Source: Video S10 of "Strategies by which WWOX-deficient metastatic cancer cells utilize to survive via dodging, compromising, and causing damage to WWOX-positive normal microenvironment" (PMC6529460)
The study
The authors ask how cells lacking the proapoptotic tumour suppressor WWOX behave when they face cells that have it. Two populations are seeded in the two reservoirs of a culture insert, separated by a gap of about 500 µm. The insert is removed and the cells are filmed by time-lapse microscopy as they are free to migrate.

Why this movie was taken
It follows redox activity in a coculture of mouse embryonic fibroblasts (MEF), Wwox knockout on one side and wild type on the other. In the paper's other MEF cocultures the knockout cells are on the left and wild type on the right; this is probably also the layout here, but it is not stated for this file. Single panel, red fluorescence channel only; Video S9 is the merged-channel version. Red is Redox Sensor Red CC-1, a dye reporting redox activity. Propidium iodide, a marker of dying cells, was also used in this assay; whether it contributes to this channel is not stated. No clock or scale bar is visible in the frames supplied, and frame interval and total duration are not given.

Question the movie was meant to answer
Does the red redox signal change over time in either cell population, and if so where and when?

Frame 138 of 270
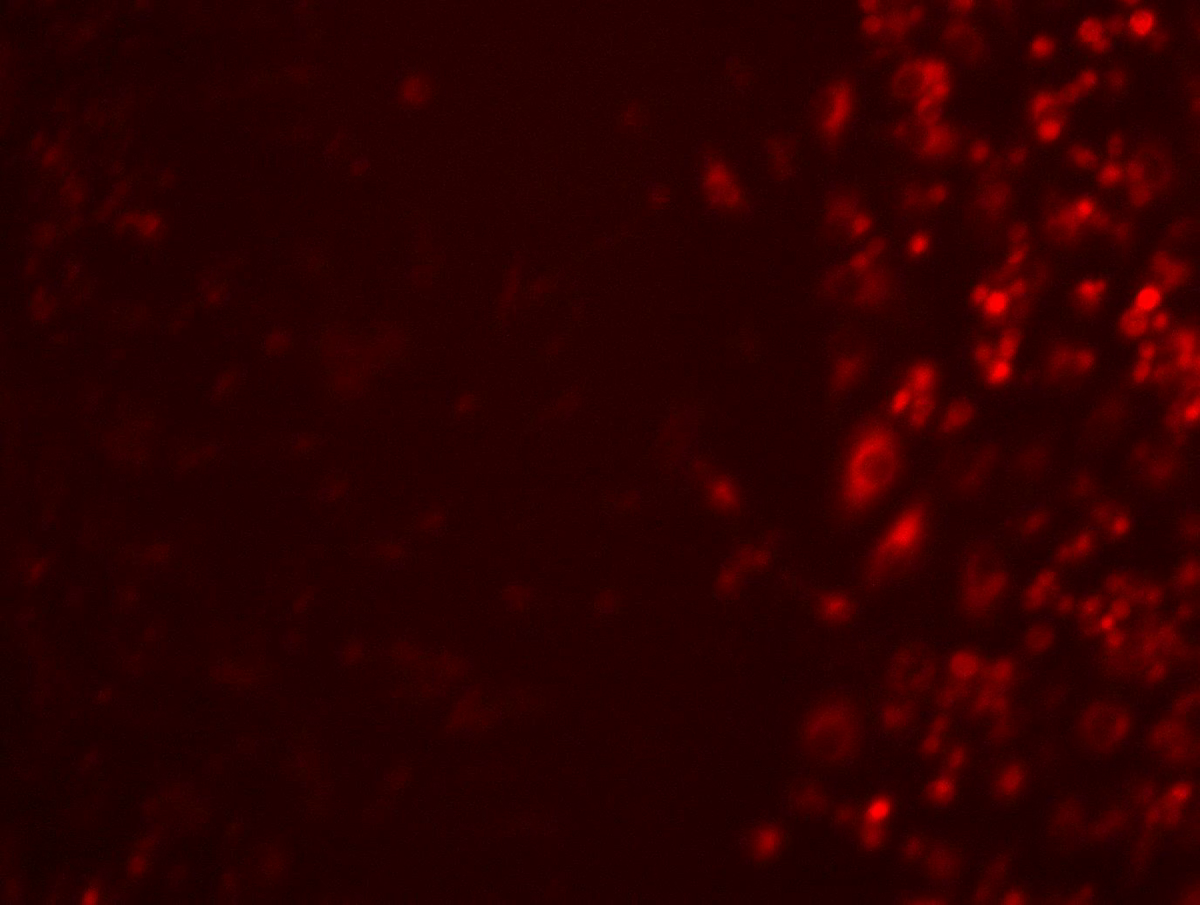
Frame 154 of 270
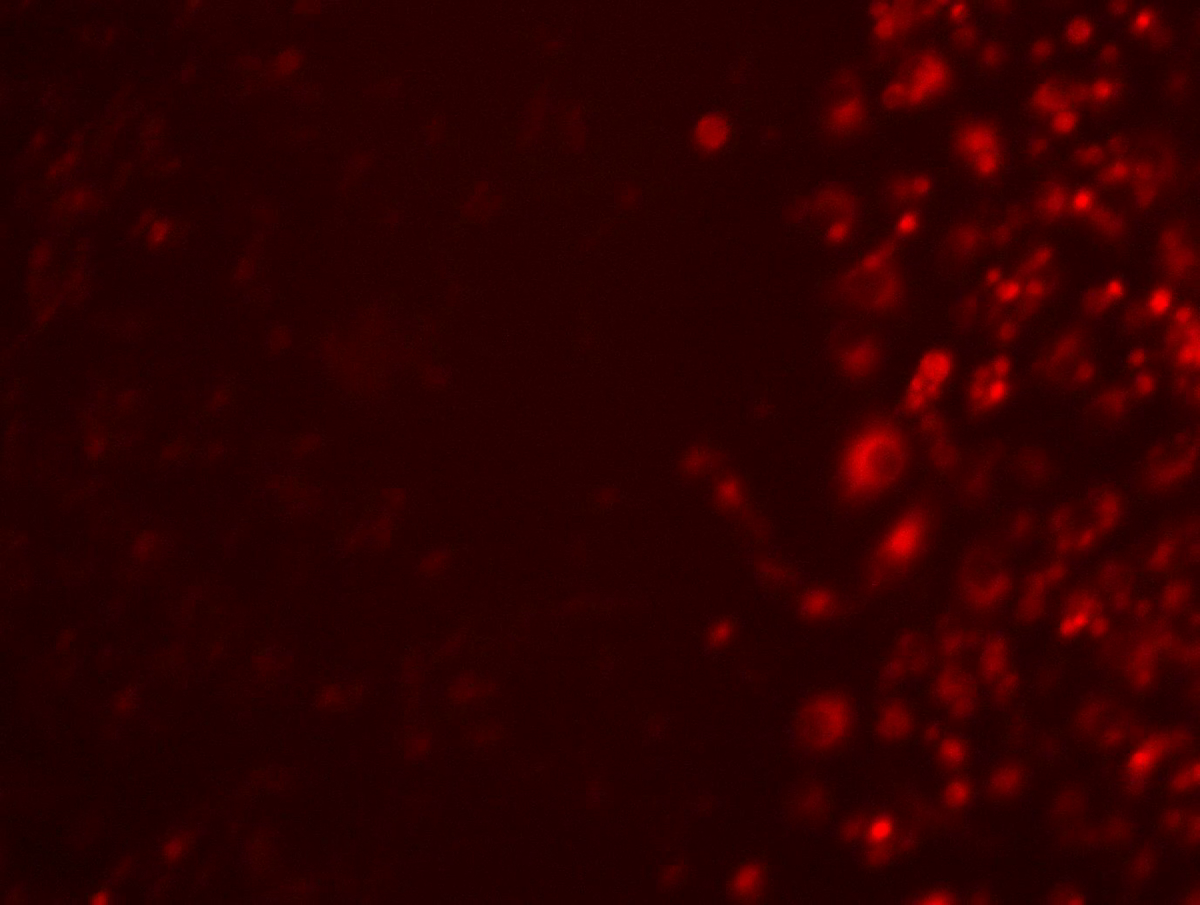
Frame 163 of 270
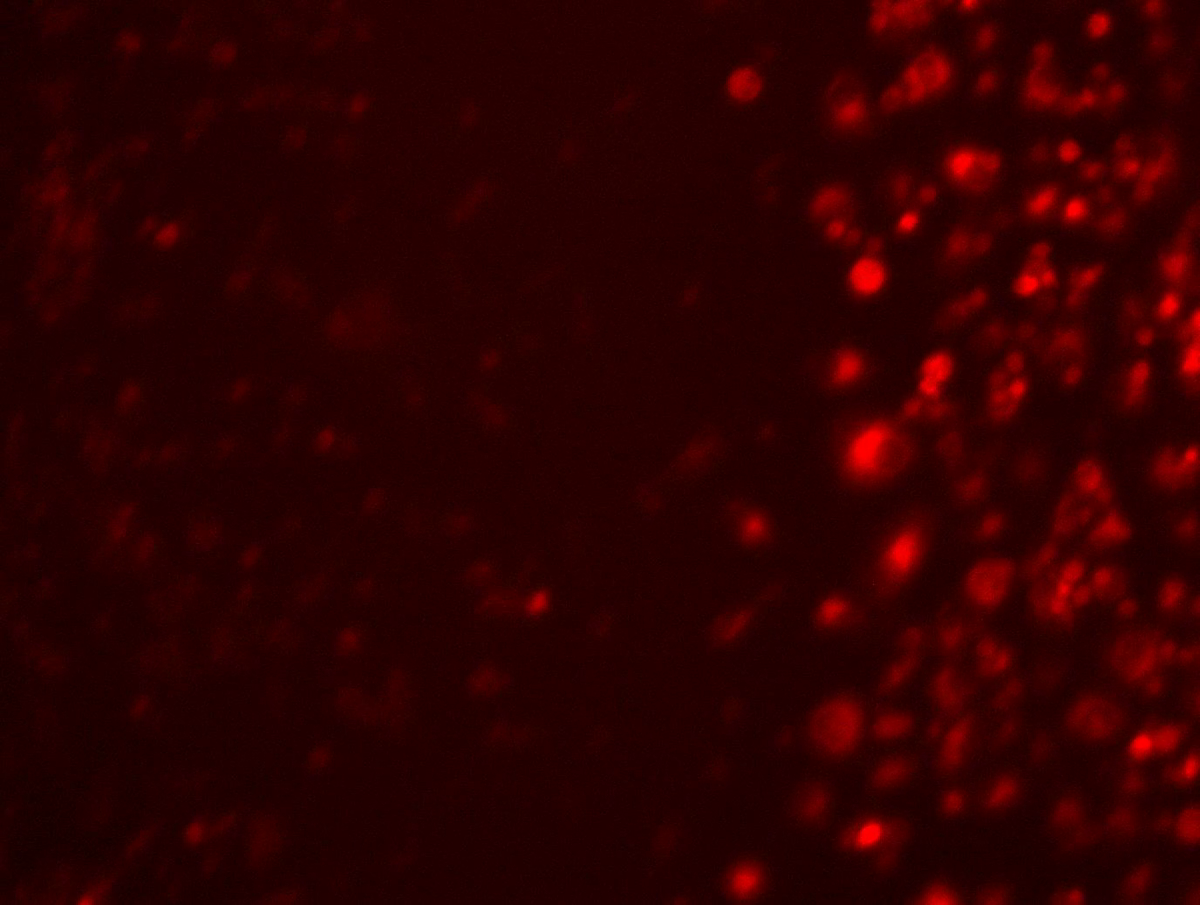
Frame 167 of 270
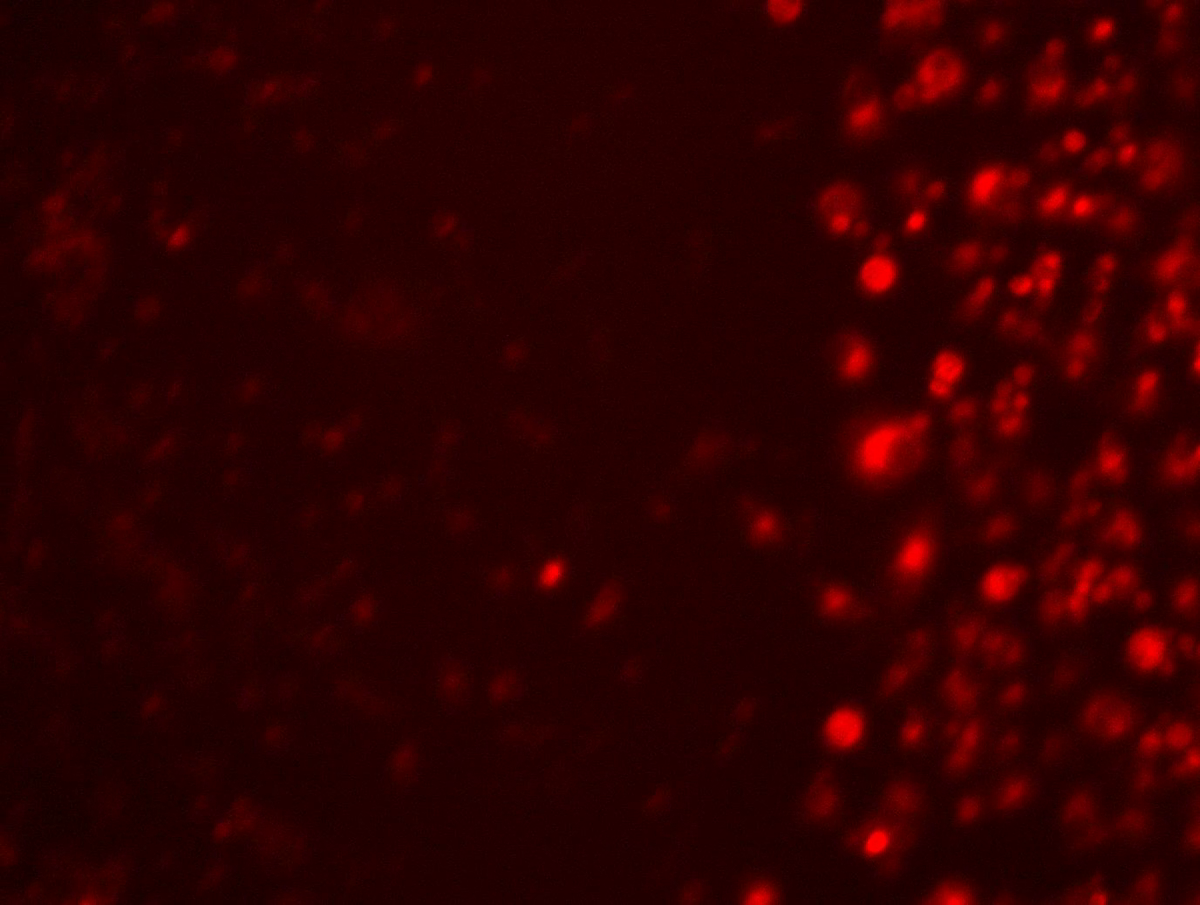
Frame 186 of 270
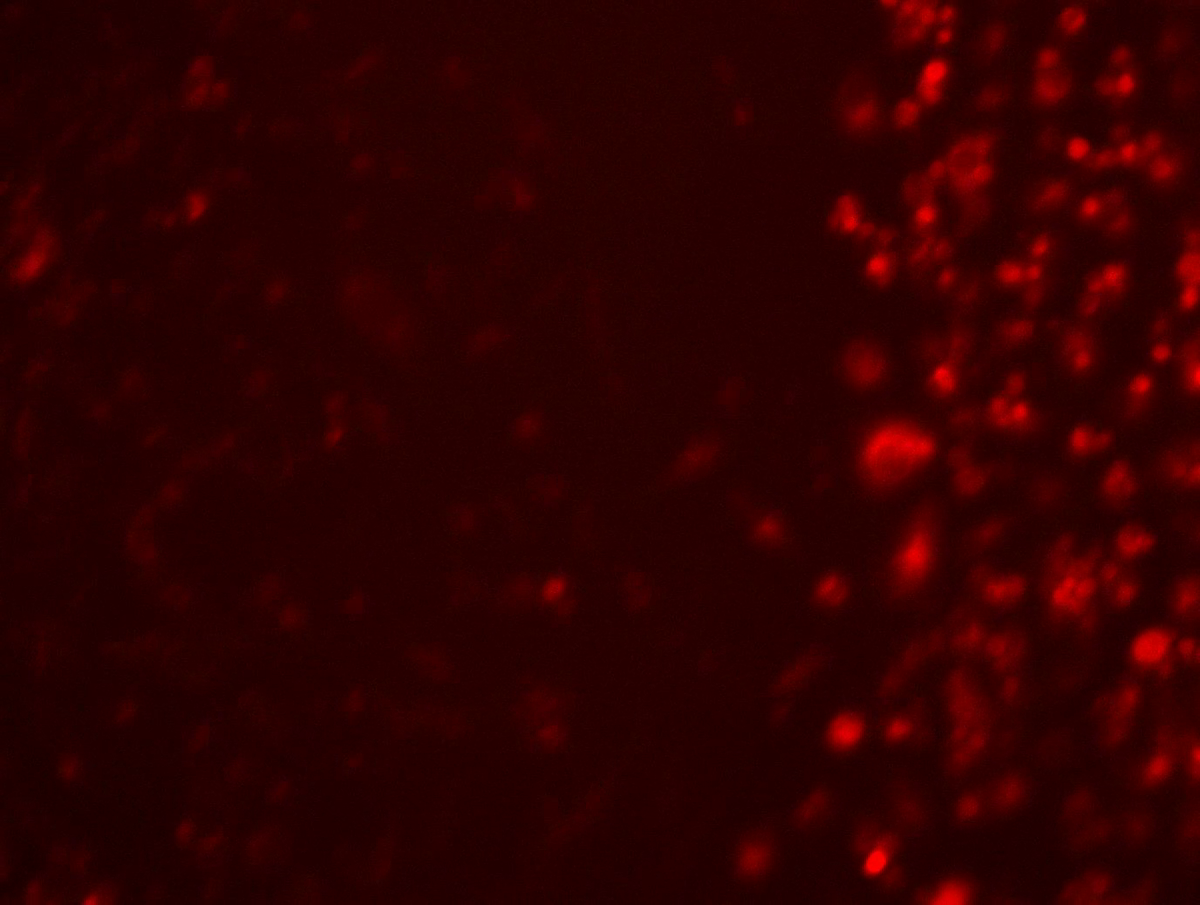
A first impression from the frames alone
Travellers returning from the wild-type front carry more label than other probable knockout cells. Seen: two moderately bright bodies leave the neighbourhood of the low margin and lie past mid-gap by 162-167, while nearly all other gap cells are barely detectable. The notes assign them to the knockout population from shape and arrival direction. Inference: if that is right, they may have acquired label at the front, by engulfing labelled fragments, nibbling neighbours or passing dye through contacts, or they may respond to contact with their own oxidation after a delay. That would be material transfer between genotypes, and would also help explain late compact label far inside the knockout side. Rounding and misassigned genotype are strong alternatives.

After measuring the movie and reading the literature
Two bright gap bodies; dye transfer not shown
Two unusually red cells do lie past the middle of the gap, but one did most of its brightening as a rounded, probably dying cell after leaving the front, and the other was already red when first seen beside the wild-type front, so neither of the two shows dye passing from wild-type to knockout cells.

The first reader saw two bright bodies past mid-gap around frames 162-167 and proposed that knockout cells had picked up label at the wild-type front. Both bodies are there. The test the idea needs, a wild-type-only tag, is absent, and no death channel can be separated, so the cause of brightening stays untested. Of the two bodies, none shows transfer; one has a first rise that coincides with contact.

Body A comes from a dim cell that can be followed leftward to mid-gap, rounded and apparently divided near x=705. The resulting spindle met labelled front cells and several unlabelled ones at frames 134-140. Its integrated red rose from about 12k to 22k there, to about 31k once rounded, and to 92k at frame 167 as it blebbed, then fell to 54k by 186. About three quarters of the rise came after it had rounded, with no red front cell seen touching it. Its leftward trip was made together with an elongated left-side cell that reached it at frame 155. A dying cell that brightens by itself fits best, but death is inferred from shape.

Body B first appears at frame 133 beside the wild-type front, already red (42.7k). It alternates between stellate (25-30k) and rounded (41-62k), ends at 27k, and turns back right after x=580. Its genotype and earlier history are unknown.

A control cell near the front doubled its measured sum (15k to 30k) between two frames on rounding, so A's first doubling does not require uptake. Bright compact bodies also lie deep in the left population and accumulate late in wild type versus wild type.

Several measurements go against this reading. A's round parent held only about 10k, so rounding does not explain the later values. The first rise does start during contact. Red body B came within about 60 px of A at its brightest frame, although A had jumped one frame earlier and B lost nothing. A stage shift falls on that jump. The one deep-left body that could be tracked was bright throughout, so a dim cell brightening far from the front was not captured.

The paper describes retrograde movement and plots knockout-side apoptosis (Fig. 6c), not labelled travellers. Supplementary Figs. S9/S10 were not viewed. Engulfment by ordinary tissue cells is known (abstract openings only). The finding is best treated as ordinary: in these two bodies, red brightness follows shape and probable death at least as much as any contact.

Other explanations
A) Label acquired at the front (first reader). For: A rises from 12-13k to about 22k between 134 and 139 while clumped with a red front cell carrying a dark compact body. Against: several cells overlap there; cell L shows a similar doubling on rounding alone; three quarters of A's rise is later; B shows no gain. About 8% for A, 3% for B. Uptake by B before frame 133 cannot be tested.

b) Delayed own oxidation after contact, without death. For: gradual rise after contact. Against: lasting rounding and a blebbed frame. About 12%.

c) Rounding alone. For: explains B's swings, cell L and perhaps A's first doubling. Against for A: parent round at about 10k versus 30-92k. About 5% as the whole account of A.

d) Misassigned identity. A: swap in the clump at 135-138 possible (about 15%). B: wild type or already labelled knockout; cannot tell.

e) Focus, display or compression. Gap background steady. The stage shift at 165/166 falls on the last jump, so a small contribution there is possible; unlikely as the main cause.

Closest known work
Nearest opened paper: PMC6529460 (the source; passages and Fig. 6 opened). Same: this assay, retrograde movement of knockout cells, knockout-side apoptosis. Differs: no single red traveller is described. What is left as new is only the single-cell history of two bodies.
Seen only as search openings, not opened: PMC8211909 (WWOX-functional cells expel deficient ones; deficient cells kill from a distance); PMC6695441 (21 normal tissue cell lines can engulf other cells); PMC3344932 (fibroblasts engulf apoptotic cancer bodies). The last two are the known kind to which real uptake would belong; no engulfment was resolved here.

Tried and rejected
Peak brightness as a measure of label: rejected, it follows rounding (L, B). Disc sum as a shape-free measure: only partly valid; it misses part of spindle and flat cells (B 142-145, A before 132, L before 141) and picks up a red neighbour of L after about 145. At B frame 145 the seed was off the cell, so that value is ignored. Rounding as the whole account of A: unlikely, from its own round parent. Duplicates, saturation and background: no fault found, except the stage jump at 165/166. Automatic back-tracks of left-side bodies: C5/C6, probably one body, usable; C1, C2 and C4 jump in crowded areas and are used only as pictures of compact dark bodies. First script failed on an import.

